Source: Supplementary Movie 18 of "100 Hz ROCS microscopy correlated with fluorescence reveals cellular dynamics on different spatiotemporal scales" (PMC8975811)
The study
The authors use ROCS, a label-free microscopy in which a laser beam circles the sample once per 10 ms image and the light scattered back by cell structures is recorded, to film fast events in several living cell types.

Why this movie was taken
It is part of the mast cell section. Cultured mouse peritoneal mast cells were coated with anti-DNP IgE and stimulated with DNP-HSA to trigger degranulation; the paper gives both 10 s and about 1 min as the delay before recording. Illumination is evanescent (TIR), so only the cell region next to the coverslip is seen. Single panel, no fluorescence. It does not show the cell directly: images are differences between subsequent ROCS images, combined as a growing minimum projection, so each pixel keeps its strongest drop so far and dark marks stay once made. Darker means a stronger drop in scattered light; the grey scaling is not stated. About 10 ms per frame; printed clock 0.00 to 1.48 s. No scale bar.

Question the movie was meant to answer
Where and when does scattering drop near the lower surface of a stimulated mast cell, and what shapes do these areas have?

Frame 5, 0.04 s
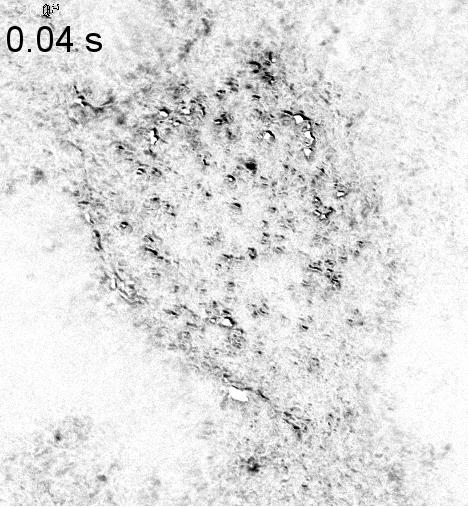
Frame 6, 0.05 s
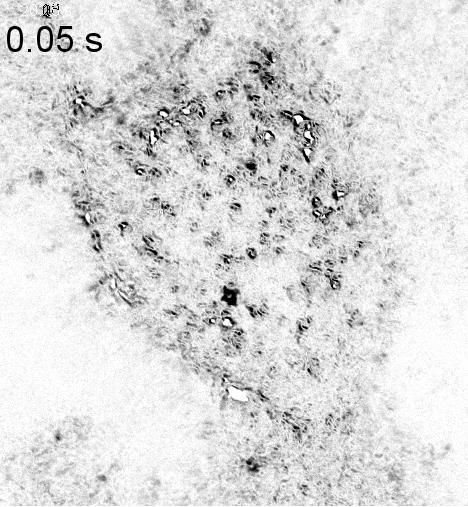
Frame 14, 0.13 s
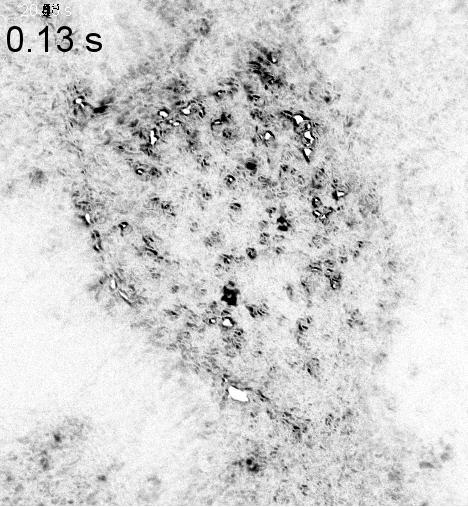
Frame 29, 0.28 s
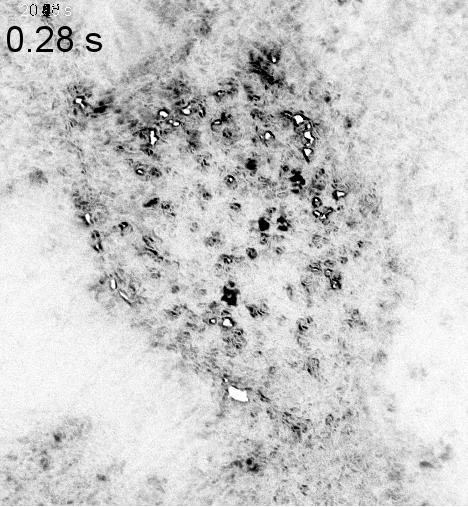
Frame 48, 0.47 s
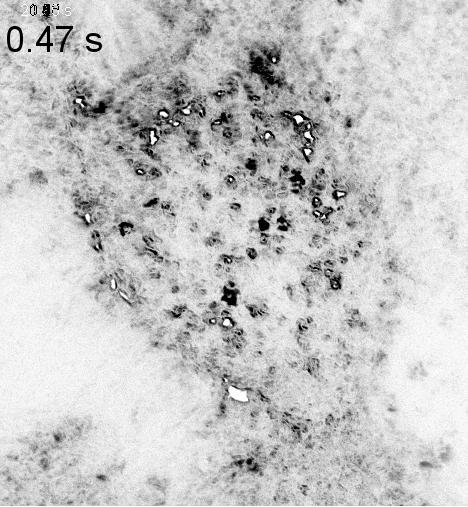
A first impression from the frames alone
Some of the strongest losses come from sites that were almost unmarked when the whole sample shifted. Seen: the shifts at 0.04 and 0.05 s drew arcs or rings round bright bodies across the cell. The 0.05 s site was nearly blank at 0.04 s, and the 0.56, 0.79 and 1.00 s sites stayed barely marked until each filled in one step. The 0.98 s site, in contrast, was a clear bright-centred ring beforehand. Inference: a body bright enough to lose so much scattering might be expected to have shown an edge during the shifts. These granules may have brightened, swollen or moved into the evanescent field shortly before the loss. A growing minimum hides every gain, so a rise just before the drop would be invisible here. If real, it would be a pre-fusion docking or swelling step, or a brief flash at pore opening. Against this, a broad, smooth body gives weak edges, and the grey scaling is unknown.

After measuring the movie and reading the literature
Mast cell granules do not brighten before release
Four patches that suddenly go dark at the base of one stimulated mast cell looked nearly unmarked beforehand in a change-only movie, but the direct movie of the same cell shows all four were already scattering light steadily, so no extra step before release is needed.

Mast cell granules near the coverslip lose their scattered light abruptly during degranulation. The first reader saw that some losses came from places hardly outlined when the sample shifted, and proposed docking, swelling or a flash just beforehand. Movie 18 keeps only losses, so it cannot test this. The full 100 Hz raw series was not available; Movie 17 gives every tenth image.

The four one-step losses are real. The contrast between 'unmarked' and 'ringed' sites is weak. Before their drops, three candidates had mean marks of 78-81 against 85 at the ringed comparison site. At frame 5, all four lay between the 42nd and 72nd percentile of areas with similar raw gradient. For their raw intensity, some are lowish (17th-26th percentile). The black display clips, and raw losses are ordinary in size.

Movie 17 shows the same cell in the same field, and 16 of 16 losses reappear in order. All four candidate sites scattered from its first frame, at moderate levels (62nd-79th percentile of the cell). None of the four gained before dropping: one was flat and three fell by 5-11%, with or without correction by unchanged areas. This meets the first reader's refutation test, apart from a slow decline where they wrote 'steady'.

A brief flash is tested less directly. The 0.79 s site was sampled about one image before its loss without a rise. At the others the gap is 6-9 images. There, the one-image drop matches the net raw loss about as well as at sites sampled just before (median ratios 7.0 and 6.7). One non-candidate site, at 1.28 s, has an unexplained high ratio of 9.2. A flash within one exposure, or a small one, remains possible.

Gains do exist elsewhere: 4 of 71 drops in this cell rose by more than 10% beforehand, against 1% of random spots, while 12 of 71 fell by as much. Selecting large drops favours such rises, so this is a weak lead.

The faint marks probably reflect small shifts of moderately bright bodies in an accumulated difference image; this is inferred, not simulated. Why scattering drops is untested here. The paper already shows bright raw spots turning dark and fluctuations before opening, but does not discuss unmarked sites. All counts come from one cell. The movies' printed clocks disagree fivefold, so durations need the original files.

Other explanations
1. Slow brightening, docking or swelling over many frames. Against: 0 of 4 sites gained; in all of Movie 17 the median late/early ratio before drops is 0.948 (71 drops) against 0.977 in controls, and 12 of 71 fell by more than 10%. For, elsewhere: 4 of 71 drops rose by more than 10% against about 30 of 3000 random bright spots (Fisher p=0.007). One lies in the Movie 18 window: the 0.71 s site (154,271) at 1.16 times its starting value, also after reference normalisation. Choosing large drops favours prior gain, and controls were not matched for size. About 3% for the four sites.
2. Brief flash at opening. Against: 0 of 71 drops had a last sampled frame over 10% above the last-three mean; mark/loss ratios as above. For: the 1.28 s site (157,205) has a ratio of 9.2, the highest of 16, with a 9-frame gap, and the 0.56 s site has 7.6; the 0.88 s site (314,239) ended 2-3% above its previous eight frames. A flash within one 10 ms exposure or under about 20% is not excluded. About 4%.
3. Noise, splicing or compression. Against: all 16 drops appear independently in Movie 17 as steps. Under 1%.
4. Whole-cell shift or focus change causing the drop. Against: surrounding rings and reference areas hardly step. Under 3%.

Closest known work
PMC8975811 (source, opened): same cell and events; bright material lost in under 10 ms, with fluctuations beforehand. Left over: only the per-site check that these four did not brighten.
PMC4964612 (opened, passages): earlier ROCS paper on macrophages; speckle changes read as cortical activity; no mast cell or exocytosis match in the passages.
PMC6442490 (opened, passages): review of mast cell compound exocytosis, including granule-granule fusion before or after membrane fusion and swelling in piecemeal release; no label-free scattering.
PMC9988257 and PMC4817151 (abstract openings only, not opened): insulin granule fusion with or without stable docking by TIRF; different cell and label.

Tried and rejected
A percentile test with a late raw reference put the 0.05 s site at the 97th percentile because most reference frames follow its drop; redone with frames 15-21. Normalising to the cell mean gave apparent gains of 7-8% at the 0.56 and 1.00 s sites (z 1.0 and 2.6 for the last frame) and z 3.1 at the 0.88 s site. The cell mean itself falls through other discharges; with unchanged reference areas, which stay level over frames 1-35, the gains at the two candidate sites vanish (1.00 and 0.95). The stable areas were chosen for small change, so they test illumination, not local drift. Spots outside the cell at frames 93 and 104 show no net loss in sampled raw frames and were excluded as passing particles (inference). Mean raw values are well below 255, though single pixels reach 255 in the 0.56 and 0.79 s masks.

